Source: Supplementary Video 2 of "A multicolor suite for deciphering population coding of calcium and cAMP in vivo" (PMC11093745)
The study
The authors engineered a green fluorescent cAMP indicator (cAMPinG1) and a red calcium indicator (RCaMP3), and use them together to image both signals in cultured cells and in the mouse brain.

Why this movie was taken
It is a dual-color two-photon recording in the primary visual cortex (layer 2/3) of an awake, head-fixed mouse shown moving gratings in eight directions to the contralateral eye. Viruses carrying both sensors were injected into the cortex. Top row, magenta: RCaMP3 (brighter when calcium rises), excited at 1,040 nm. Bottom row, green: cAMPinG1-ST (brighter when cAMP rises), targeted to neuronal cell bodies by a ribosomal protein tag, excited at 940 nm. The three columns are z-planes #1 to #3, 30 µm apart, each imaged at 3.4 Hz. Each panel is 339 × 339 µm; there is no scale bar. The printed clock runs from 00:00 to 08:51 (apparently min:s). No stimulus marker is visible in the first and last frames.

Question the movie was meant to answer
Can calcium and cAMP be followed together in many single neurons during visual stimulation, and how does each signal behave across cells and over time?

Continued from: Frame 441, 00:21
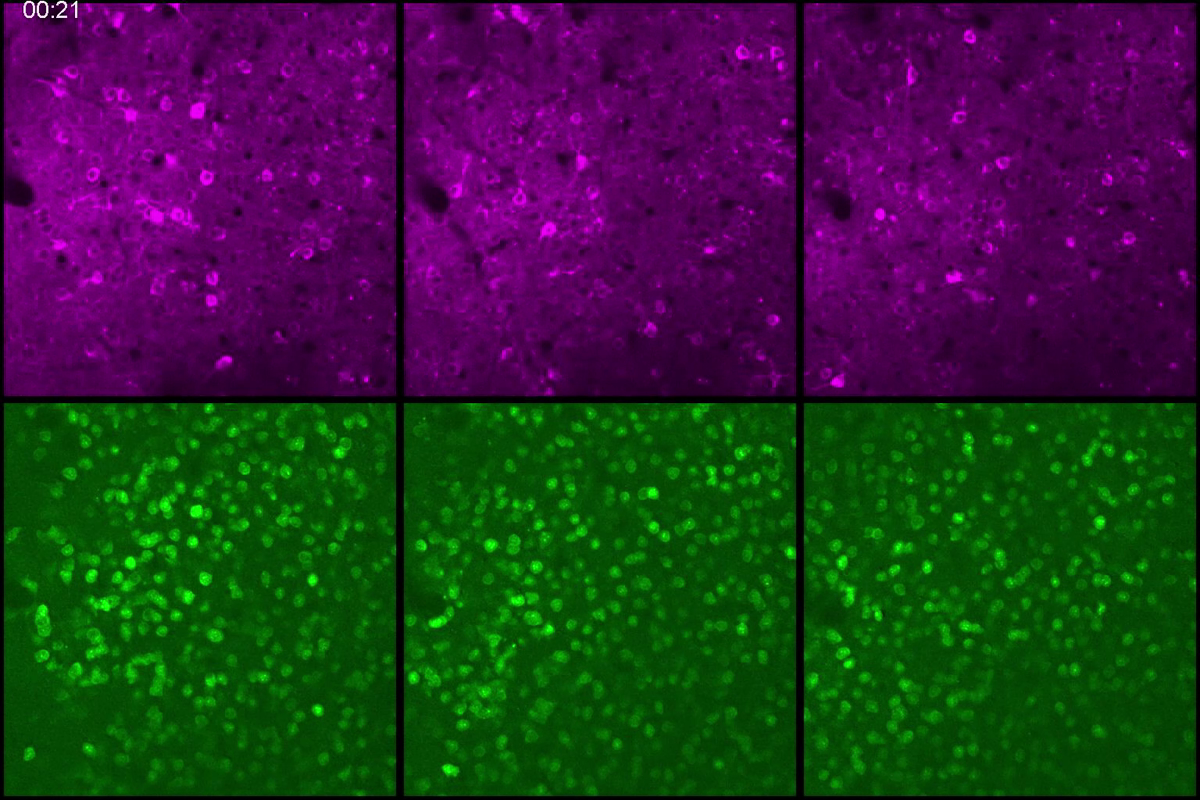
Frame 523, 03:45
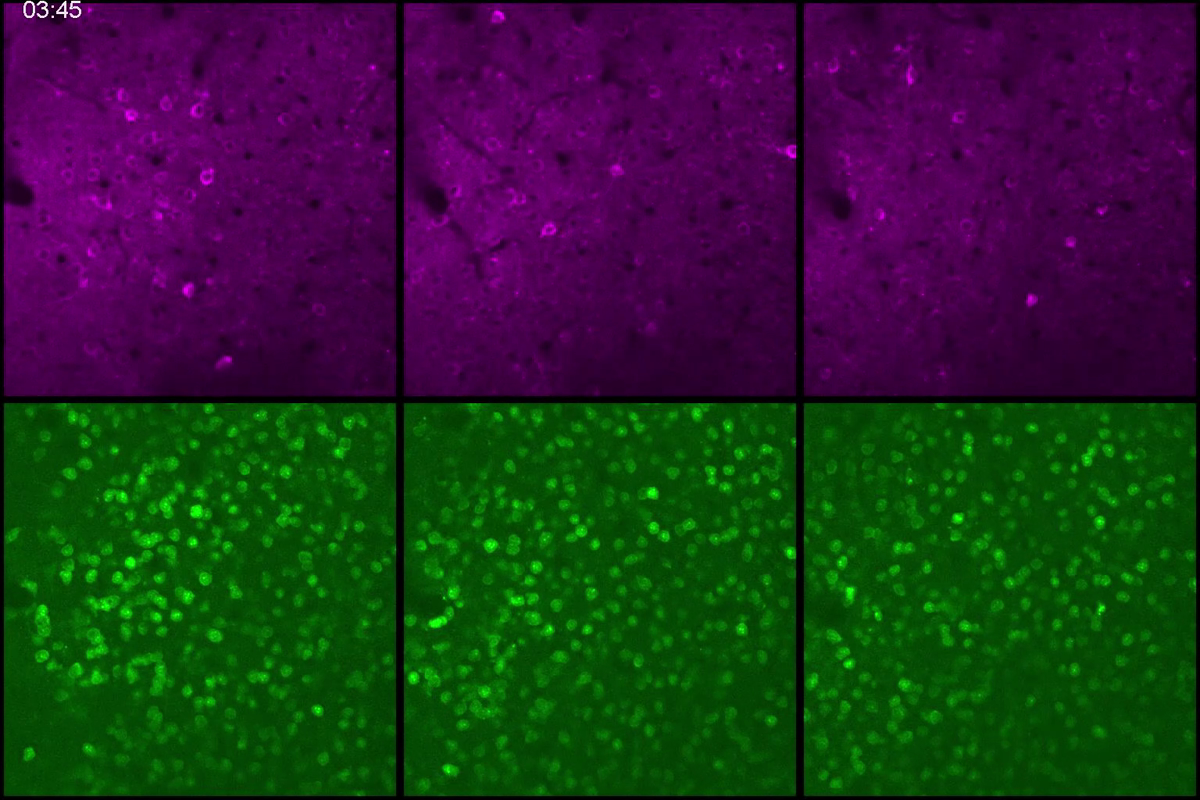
CAMP rises in selected neurons and then ebbs across the whole population, while calcium waves go on. The 03:45 frame is a lull, with about a quarter as many bright RCaMP3 somata as at 00:21, but the neuropil keeps rising and falling between: strongly near 01:06, the same surge the first pass printed as 00:51, and just as strongly near 03:20. Shared input has therefore not faded. The lowest bright plane #1 soma is slowly losing RCaMP3 signal, so bleaching or slipping focus may contribute there.

Between about 00:40 and 01:40, roughly a tenth of cAMPinG1-ST somata stand at least 15% above the opening level, the build-up seen cell by cell in the first pass. From about 01:30 to 02:40 nearly every soma in all three planes dims, by a median near 14%. A few active exceptions stay high, including the central plane #1 soma and the plane #2 soma that climbed wave by wave.

So broad a fall, while calcium waves continue, suggests a shared influence such as waning noradrenaline. Noradrenaline is known to drive cAMP-PKA signalling in cortical pyramidal neurons, including occipital ones (PMC4140213). A change in focus or bleaching could contribute.

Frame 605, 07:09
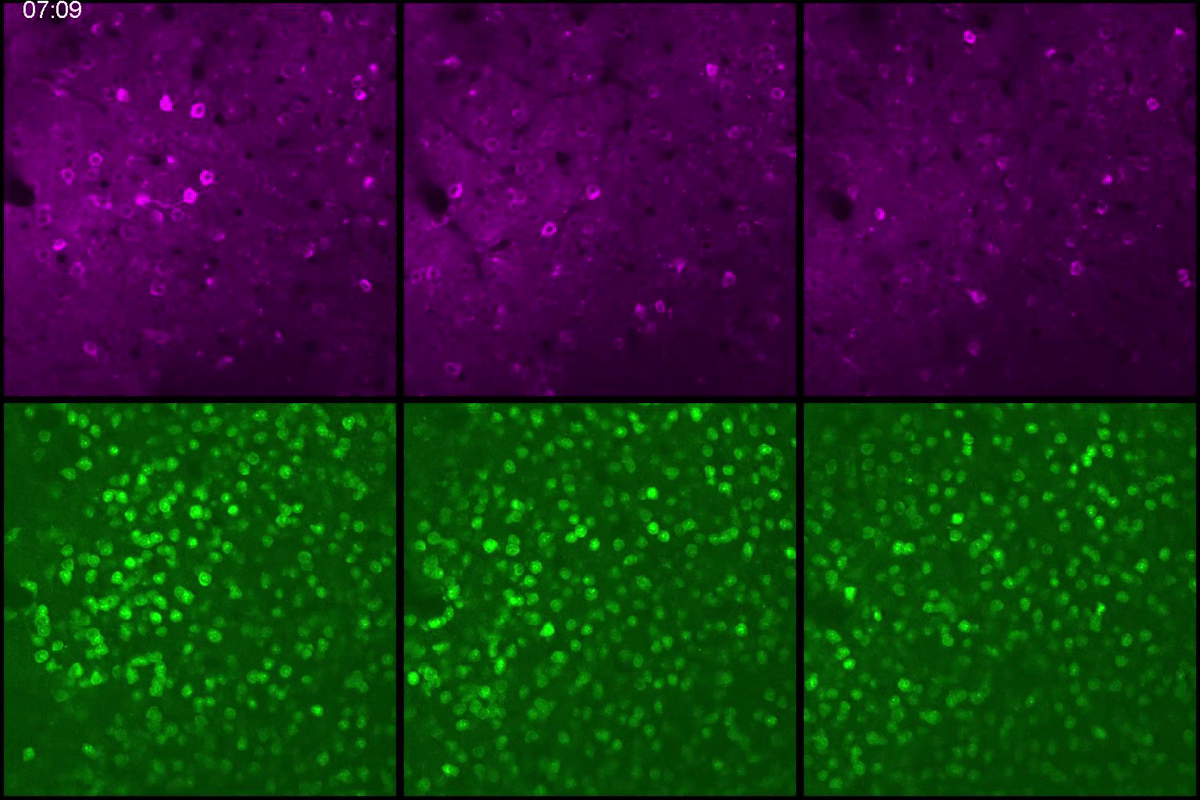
Somatic cAMP climbs across much of layer 2/3, in a common step and in cell-specific jumps. RCaMP3 waves continue and reach their strongest level of this pass near 06:56. By 07:09 the neuropil is back near its lull level, yet somata in all three planes stay bright, especially in plane #1, which suggests cell-specific spiking outlasting shared input.

Between about 05:30 and 06:05, some 95% of cAMPinG1-ST somata brighten, by a median of about 9%, without a matching calcium step. A shared neuromodulatory input would do this, since brief noradrenaline release gives minutes-lasting PKA activation in cortical pyramidal cells (PMC7645030); a small focus or brightness change is the alternative. Since 03:45, about one soma in six has gained 30% or more, and hardly any has lost as much.

In plane #2, a ring-shaped soma is calcium-bright around 03:45–04:00, weak at 04:21 and 06:00, and bright again at 04:51, 05:30, 06:36 and 07:09. Its matching cAMP signal, which had declined since the opening, rises in steps by about half and passes its starting level. Repeated calcium entry may have engaged calcium-sensitive cyclases there, on top of the shared rise.

The lowest plane #1 soma goes on dimming gradually, unlike a spiking cell.

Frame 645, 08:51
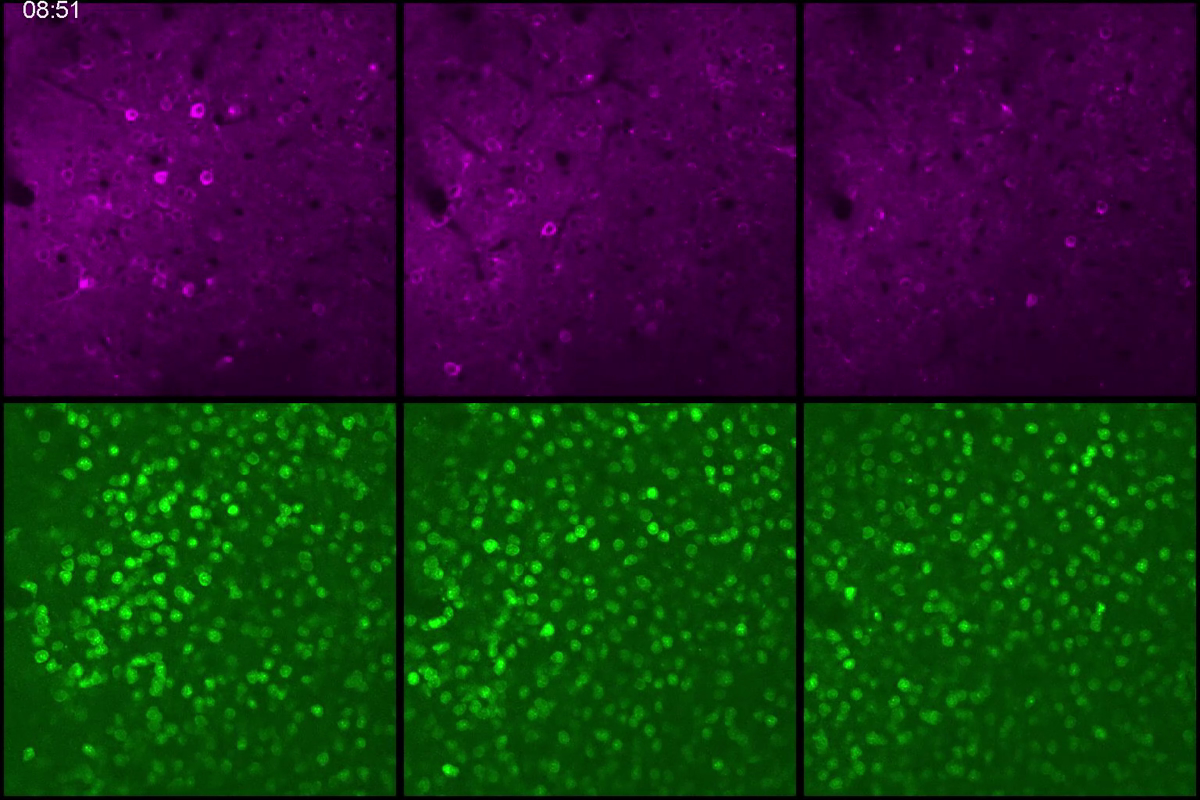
The shared calcium waves stop, and cAMP outlasts them. From about 07:15 RCaMP3 in the neuropil of all three planes is almost flat, as it was in the first 15 seconds of this pass, so the sequence of gratings has probably ended, although no marker shows it. Scattered somata still fire, and two plane #1 ring cells stay prominent to 08:51, so spontaneous activity persists.

cAMPinG1-ST keeps rising after the waves. About two thirds of somata gain signal from 07:09, more than a quarter of them by at least 15% of their opening level, to a peak near 07:35–07:55. It then falls in about 85% of cells by a median near 7%. This slow course fits cAMP made during the late strong activity, or by a shared neuromodulator, being cleared by phosphodiesterases.

Cells also keep their own histories. In plane #2, a ring-shaped soma far below the vessel is weak at 07:09, calcium-bright from 07:30, dim at 08:21 and bright again by 08:30. Its cAMP rises by about half and falls only partly through the dip. The earlier paired plane #2 soma keeps its high cAMP as its calcium weakens, whereas the central plane #1 soma, high since the first minute, loses much of its excess. Focus drift could contribute to some single-cell changes.

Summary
Layer 2/3 neurons signal on two timescales here. RCaMP3 follows firing within about a second. In the first pass (00:00–00:59), a first shared wave at about 00:04 is followed by waves in all three planes at about 00:14, 00:23, 00:31, 00:39, 00:47 and 00:55. These later ones come about every eight seconds and last about four, as repeated gratings would. Each recruits a partly different ensemble. cAMPinG1-ST responds in selected somata a few seconds after their calcium: about one soma in fifteen is raised by at least 15% at 00:14, and about one in seven at 00:59, with some gaining half or more.

The fast pass covers the same recording to 08:51, on a clock about 15 s ahead of the first. Calcium waves continue until about 07:10 and then stop. cAMP first rises in single cells, falls in nearly all somata from about 01:30 to 02:40, steps up in nearly all between 05:30 and 06:05, rises further after 07:00 to a peak near 07:45, and then slowly declines.

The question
Yes for joint tracking. Hundreds of somata keep their lateral positions for almost nine minutes, and both signals can be read in the same cell. Calcium is fast, with shared waves and changing ensembles. cAMP is slow: in responding cells it rises fastest one to two seconds behind calcium, stays high between waves, and recovers over tens of seconds. Each neuron's cAMP follows its own calcium, not that of randomly chosen neurons in the same plane, and about two thirds of the most calcium-active tenth of somata gain at least 15% in the first minute, against a sixth of the least active half. Yet some active cells show no rise, and population-wide shifts occur without a matching calcium change. Which part comes from vision remains open, because no stimulus or behaviour is marked. Display smoothing may stretch the lags, saturation hides rises in the brightest soma, and focus drift or bleaching could affect slow trends.

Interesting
First, one plane #2 soma recruited by wave after wave climbs in cAMP stepwise to more than double by 00:37, while a plane #1 soma that fires once near 00:25 rises about 40% and recovers by 00:55. cAMP may count recent bursts, through calcium-stimulated cyclases (known to link calcium entry to cAMP; PMC1395303) and slow phosphodiesterases. Confidence is moderate. Test by evoking set numbers of bursts optogenetically, with cyclase or phosphodiesterase inhibitors.

Second, about 97% of somata lose cAMP signal between about 01:30 and 02:40, and 95% gain it between 05:30 and 06:05. A shared noradrenaline signal is plausible, since brief release activates PKA for minutes in cortical pyramidal cells (PMC7645030). Confidence is low to moderate, since focus or brightness could shift too. Test with a cAMP-insensitive sensor mutant, β-receptor blockers and pupil tracking.

Third, the ring-shaped cell at the far edge of plane #2 shows no cAMP rise after five seconds of calcium at 00:09–00:14, but gains about half after calcium returns near 07:30. Neuromodulatory state may gate coupling between calcium and cyclase. Confidence is low, from one cell. Test by pairing evoked firing with and without noradrenergic stimulation.

